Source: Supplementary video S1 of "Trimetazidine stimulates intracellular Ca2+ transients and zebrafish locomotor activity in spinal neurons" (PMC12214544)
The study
The authors give trimetazidine (TMZ), a metabolic drug used against angina, to zebrafish larvae and examine locomotion and calcium signals in neurons of the living animal.

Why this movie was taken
It is the spinal cord recording. A single 4-day-old Tg(neurod1:GCaMP6f) larva, embedded in agarose, is filmed from the side in its caudal part (40X). Neurons express the calcium sensor GCaMP6f, brighter when calcium rises; motor neurons and interneurons cannot be told apart by the marker. Fluorescence is shown in false colour, from black/blue (low) through purple and red to orange/yellow (high). Top: before TMZ. Bottom: the same larva after 100 µM TMZ, recorded after a 1 min wait for diffusion. The two recordings were made one after the other but play together. The printed clock runs from 00:00 to 10:02, apparently min:s; playback is sped up (70 fps). The methods give 2412 frames at 150 ms intervals, which does not match a 10 min clock. No scale bar.

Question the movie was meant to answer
Does calcium activity in the spinal cord neurons differ before and after TMZ, and if so, how and where?

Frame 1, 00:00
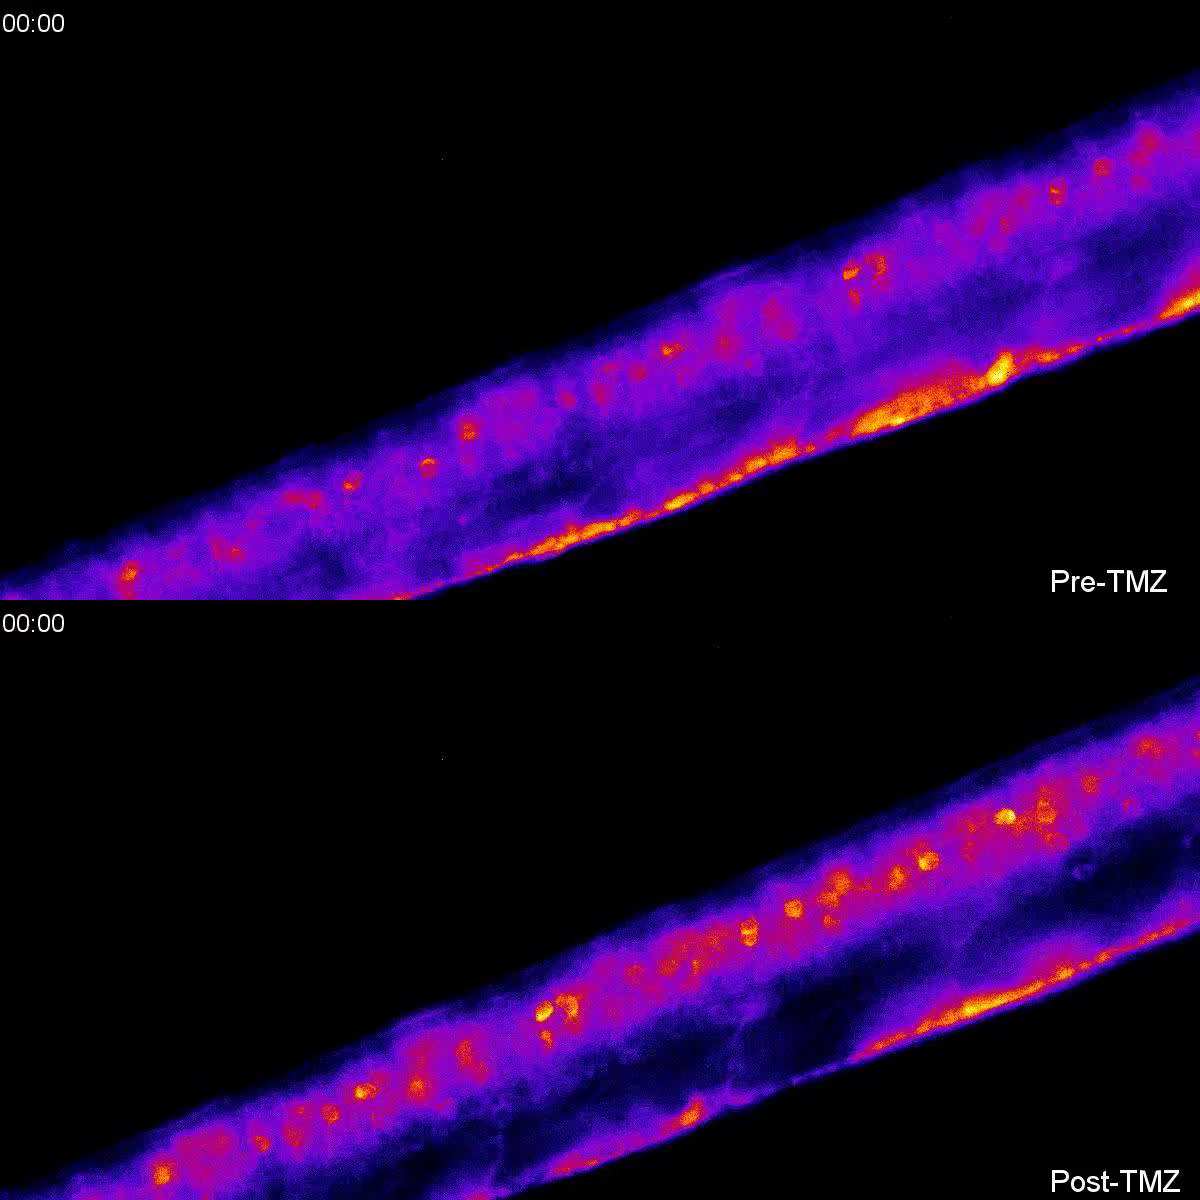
The spinal cord of this larva holds the circuits for swimming: interneurons set the rhythm and left-right alternation, and motor neurons drive the segmental muscles. When these cells fire, calcium enters through voltage-gated channels and GCaMP6f brightens, so brief flashes report bursts of activity, while a raised steady signal can reflect resting calcium or simply more sensor. Trimetazidine is known mainly for inhibiting fatty-acid oxidation; the test is whether it alters neuronal calcium within minutes.

The cord is the dorsal band dotted with somata. Before TMZ, most neurons sit at low signal over diffuse neuropil and out-of-focus fluorescence, with a few brighter cells. After TMZ, more somata stand out and are brighter from the first frame, so any difference was already present when this recording began. The larva has shifted along its axis, but a recognisable trio of neurons appears in both recordings and is brighter after the drug.

That favours raised calcium, but a changed focal plane could contribute: the post-TMZ cord looks crisper, and the corresponding stretch of the bright ventral margin, probably not neuronal and perhaps autofluorescent, is dimmer. A single frame cannot separate firing from baseline; repeated flashes in matched cells would.

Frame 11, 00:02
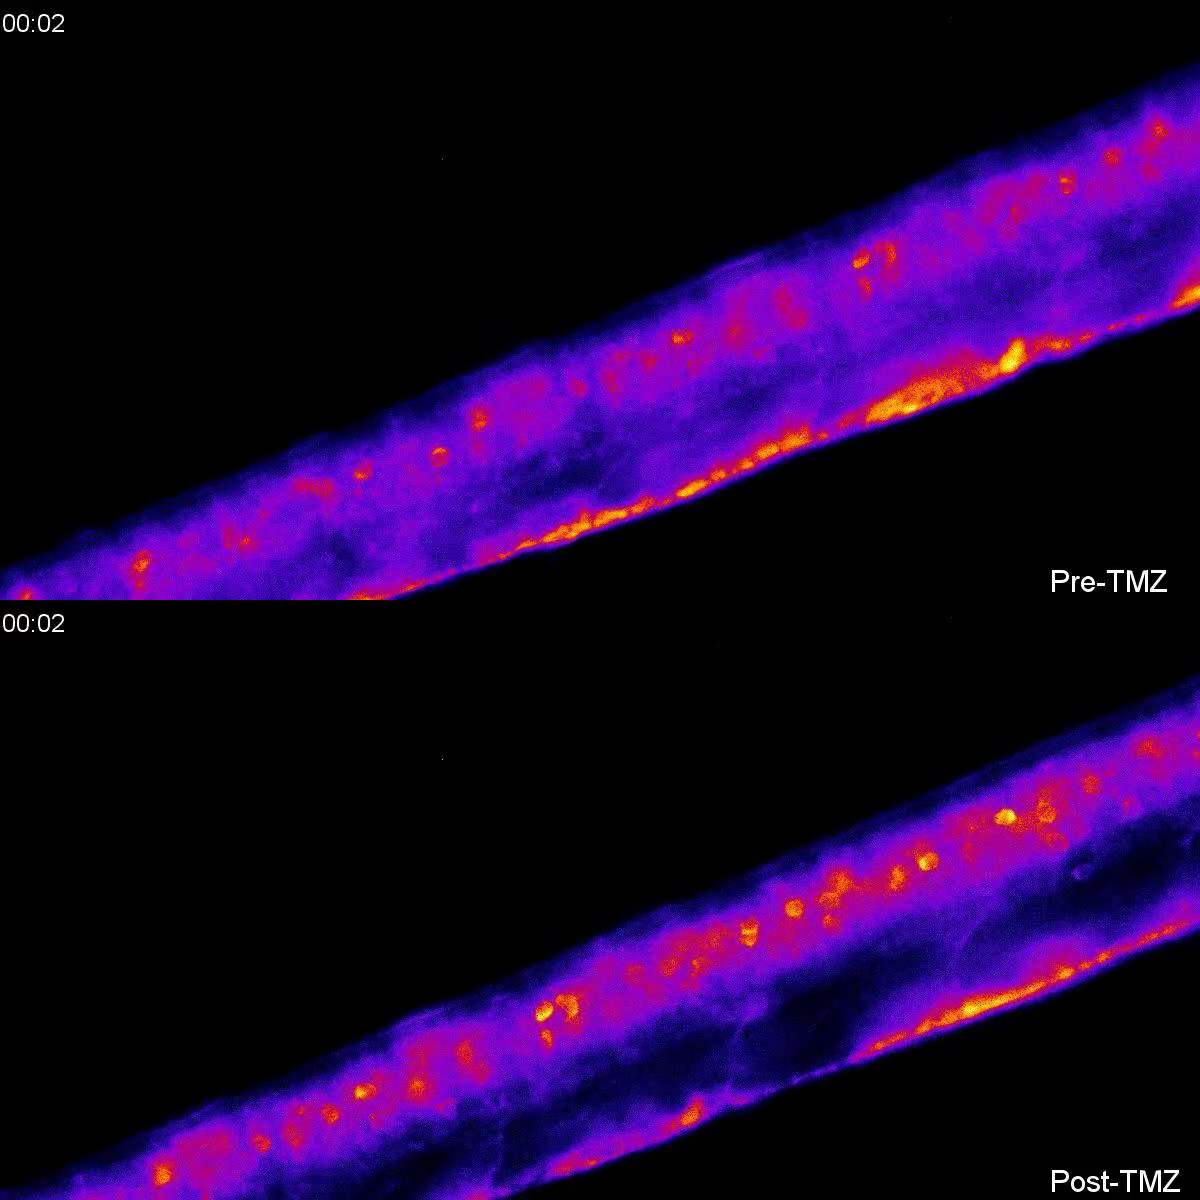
The untreated cord probably fires a small motor burst as this recording opens. Between about 1 and 2 s the caudal body slips by less than a cell diameter, carrying cord neurons and ventral margin together, and the cord signal rises by about 5%, slightly more toward the probable rostral end, while the margin does not brighten. A muscle twitch driven by motor neurons would produce both changes. The rise is small, so a focus change during the slip could contribute, and the peak may have fallen between frames.

After TMZ, the cord stays in place and the same bright neurons remain bright, with no distinct flash. GCaMP6f signals after a brief burst usually fade within about a second, so brightness held for 2 s points away from an isolated burst caught by chance at the start. Sustained firing, raised resting calcium, higher sensor content or the different focal plane all remain possible.

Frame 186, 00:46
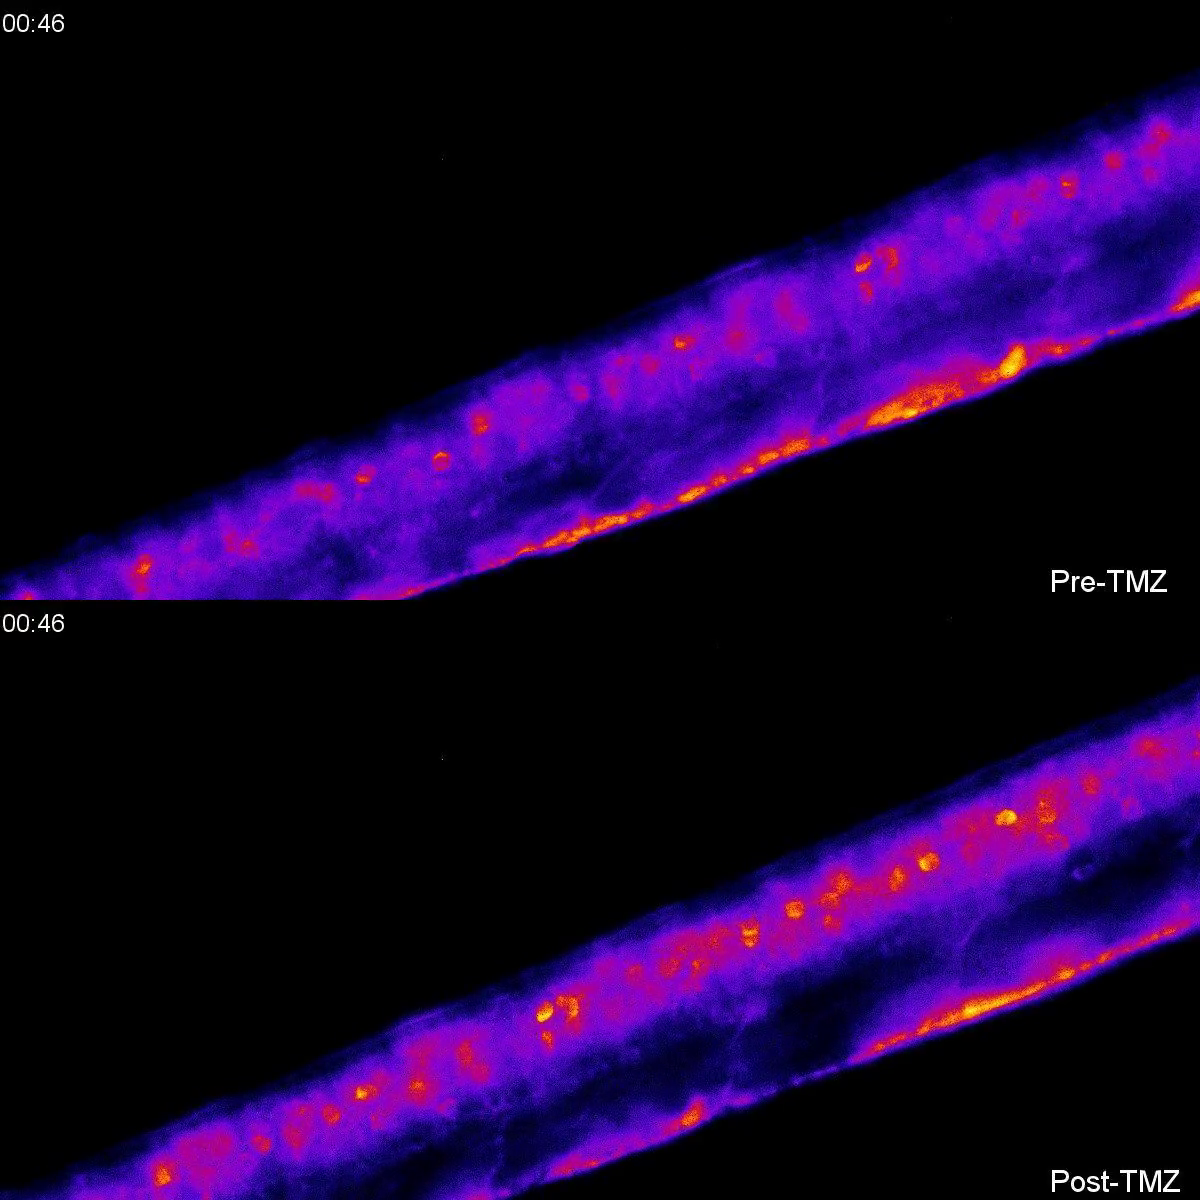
The spinal circuits after TMZ fire intermittently as a unit. Somata and neuropil brighten along the whole visible cord at 0:12 (about 12% above rest), at 0:26 (about 19%, still raised a second later) and weakly at 0:40. The ventral margin stays constant each time, so calcium entry explains the rises better than focus or illumination. At 0:26 the body shifts by about half a cell diameter and quickly returns, which fits a weak swim attempt.

These bursts ride on a plateau: the trio and other matched neurons stay roughly 1.2 to 1.4 times brighter than before TMZ. The plateau was present before the first burst, so it is not just burst residue; raised resting calcium, tonic firing, more sensor per cell or the changed focal plane remain possible.

Before TMZ, the cord signal falls by about an eighth from its 0:02 level, fastest in the first 10 s, as the body eases back. That fits calcium clearing after the opening burst. The margin fades steadily, probably by bleaching, and no second burst appears.

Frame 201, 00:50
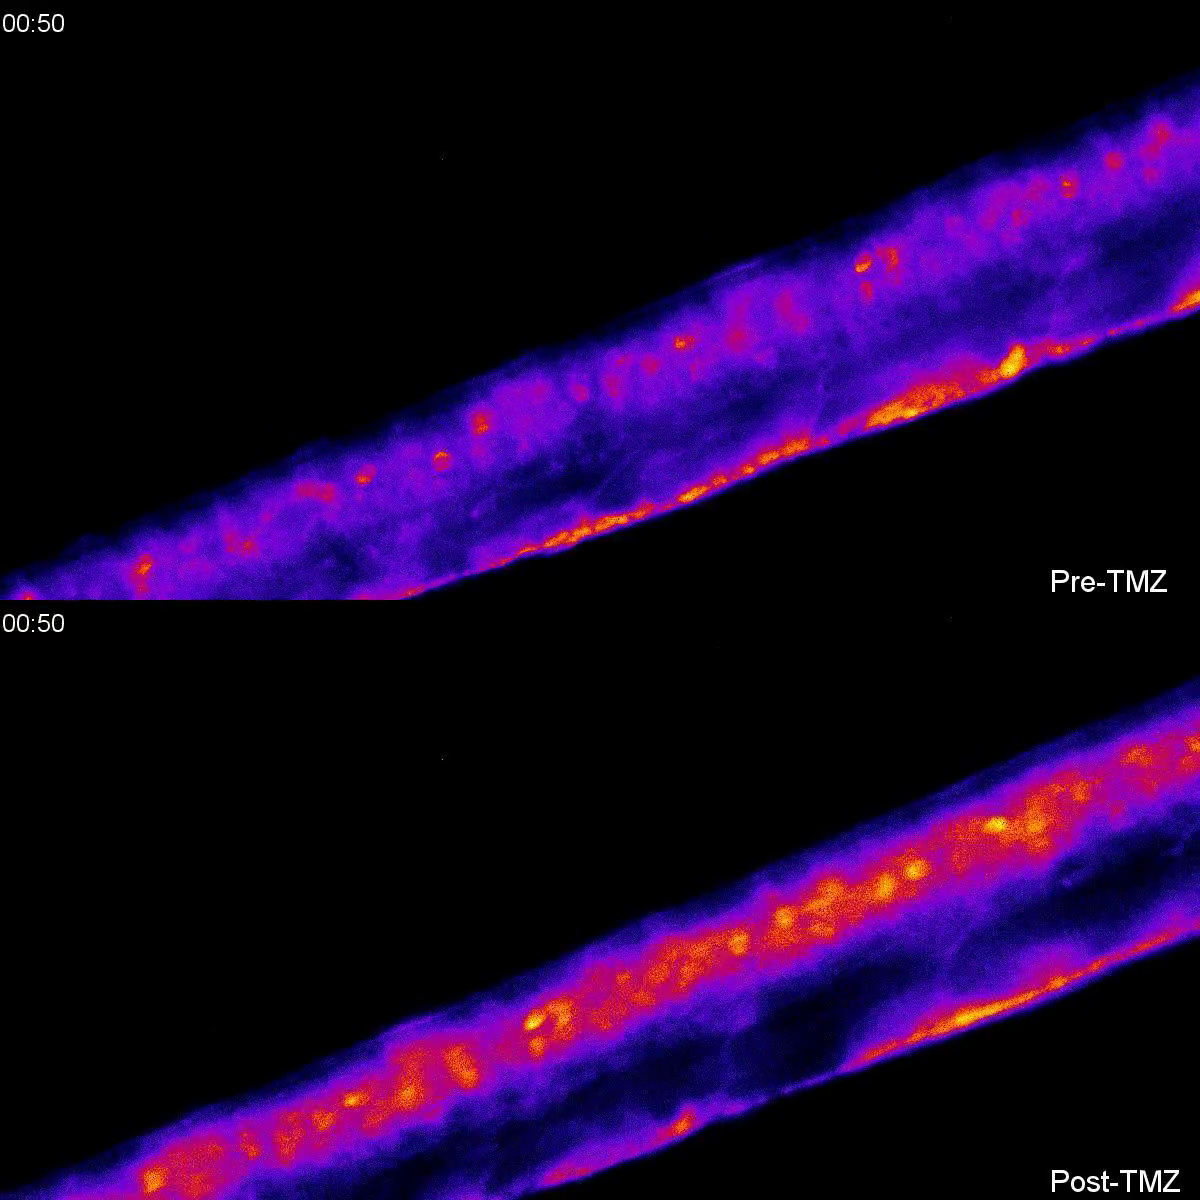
The spinal circuits after TMZ fire in their strongest pair of bursts so far: calcium rises by about 30% along the whole visible cord at 0:47, falls most of the way back by 0:48 and rises again by 0:50. Somata and the diffuse signal around them brighten while the ventral margin hardly changes, so a focus shift or brighter illumination is an unlikely cause. Neurons are smeared along the body axis at 0:47, and cord and margin are displaced together at 0:50. Calcium and movement coinciding suggests two swim attempts against the agarose, with motor neurons and interneurons recruited together; any head-to-tail delay is too fast to see here.

The bursts ride on the raised plateau, so activity and resting signal both differ from the untreated cord. The brightest somata change least, fitting high sensor content, though partial saturation is possible.

Before TMZ, the cord stays quiet and still.

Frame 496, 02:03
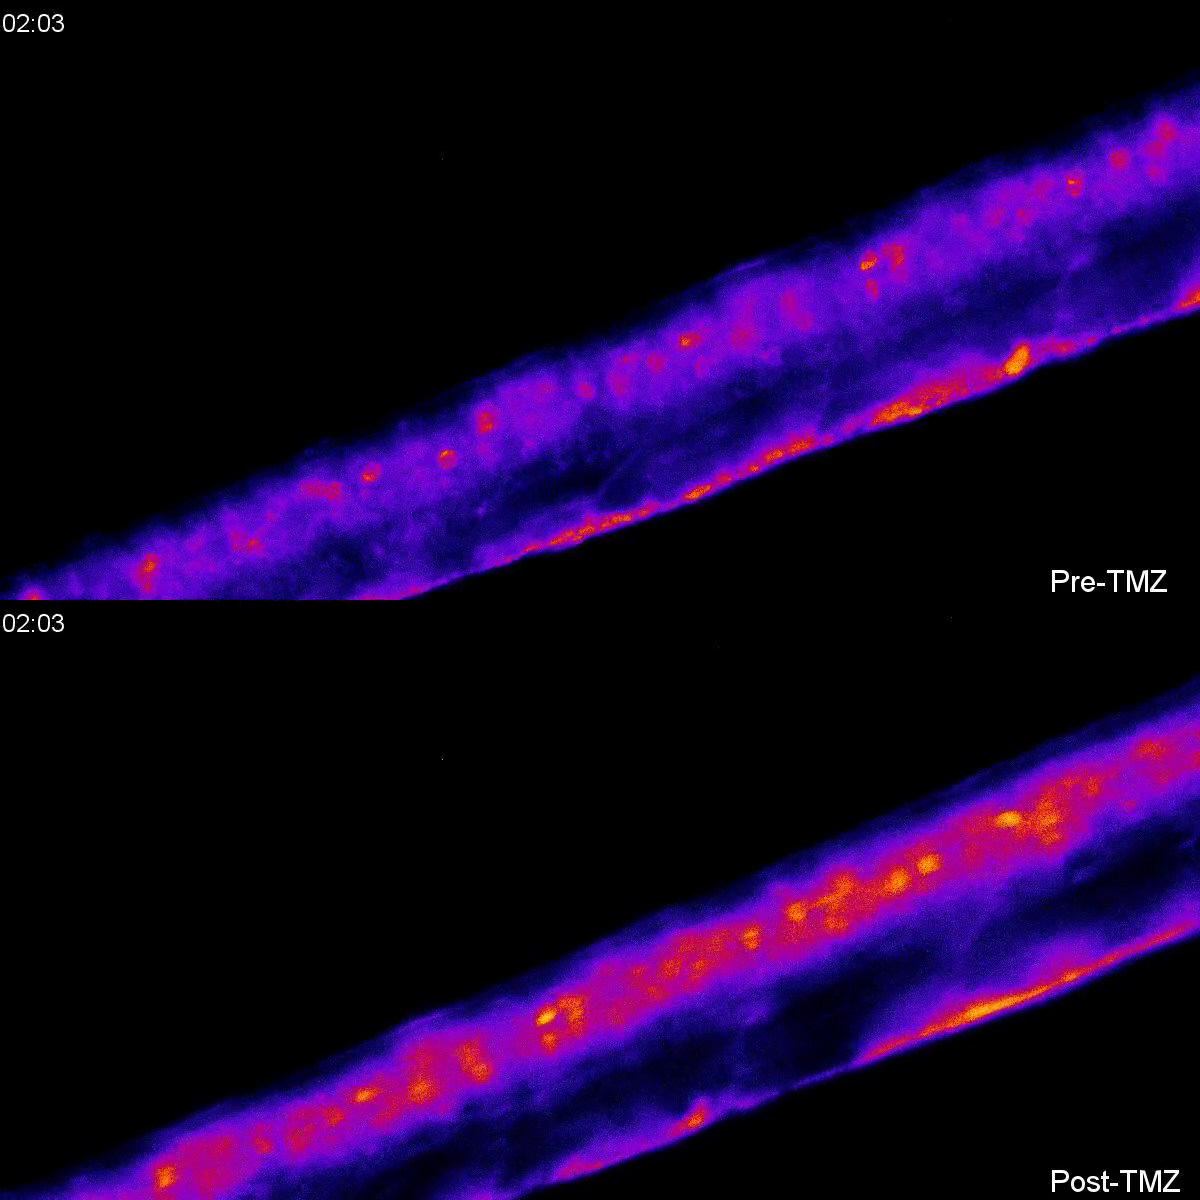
The post-TMZ spinal circuits rest after the strong pair and then burst again and again. Calcium clears to the plateau over about 10 s and stays there for half a minute. The whole visible cord then brightens at 1:26, 1:37, 1:47, 1:54, 2:00 and 2:03, in somata and neuropil together, while the ventral margin barely changes. The gaps shorten from about 11 to 4 s and the rises grow from about 14% to nearly 30%, so drive to the swim network is probably building. At several bursts the body shifts by up to half a cell diameter and returns, and somata are drawn out along the body axis, fitting repeated weak swim attempts.

Synchronous recruitment from rest suggests a shared command, perhaps descending from the brain or triggered by sensory input, rather than each neuron firing independently.

Before TMZ, no cord-wide rise appears; the body drifts slightly and the ventral margin dims steadily, probably through bleaching. The contrast favours more frequent motor bursts after TMZ, though recording order and handling could contribute.

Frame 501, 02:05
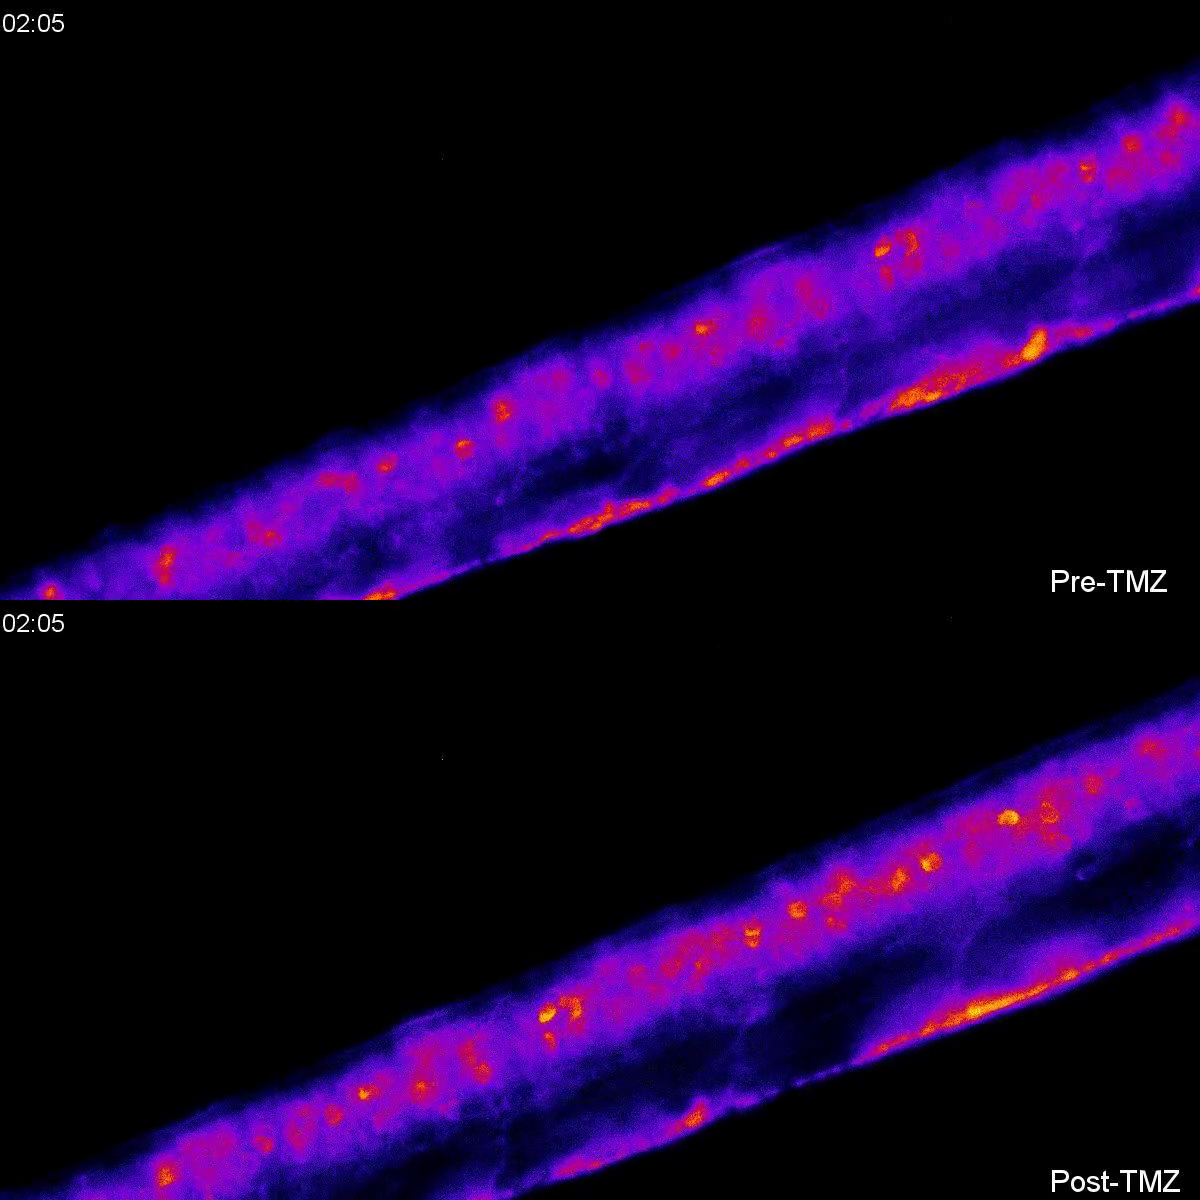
The post-TMZ spinal circuits are recovering from the burst seen at 2:03. Somata and neuropil have fallen back close to the raised plateau within about 2 s, while the ventral margin stays constant, as expected when firing stops, calcium is cleared and GCaMP6f unbinds it. The smeared somata are compact again in almost the same positions, and some show a rim around a darker centre, fitting sensor largely excluded from the nucleus.

Before TMZ, the cord has just fired. The larva has slipped along its axis by about a cell diameter and tilted slightly, carrying cord and margin together. Calcium is up by nearly a fifth in somata and neuropil, including the trio, and most strongly toward the probable rostral end, while the margin is no brighter than just before the movement. A focus change alone should not raise the cord selectively, so this is a motor burst, perhaps past its peak. The untreated cord is not silent, and the drug contrast becomes one of frequency or kind of burst.

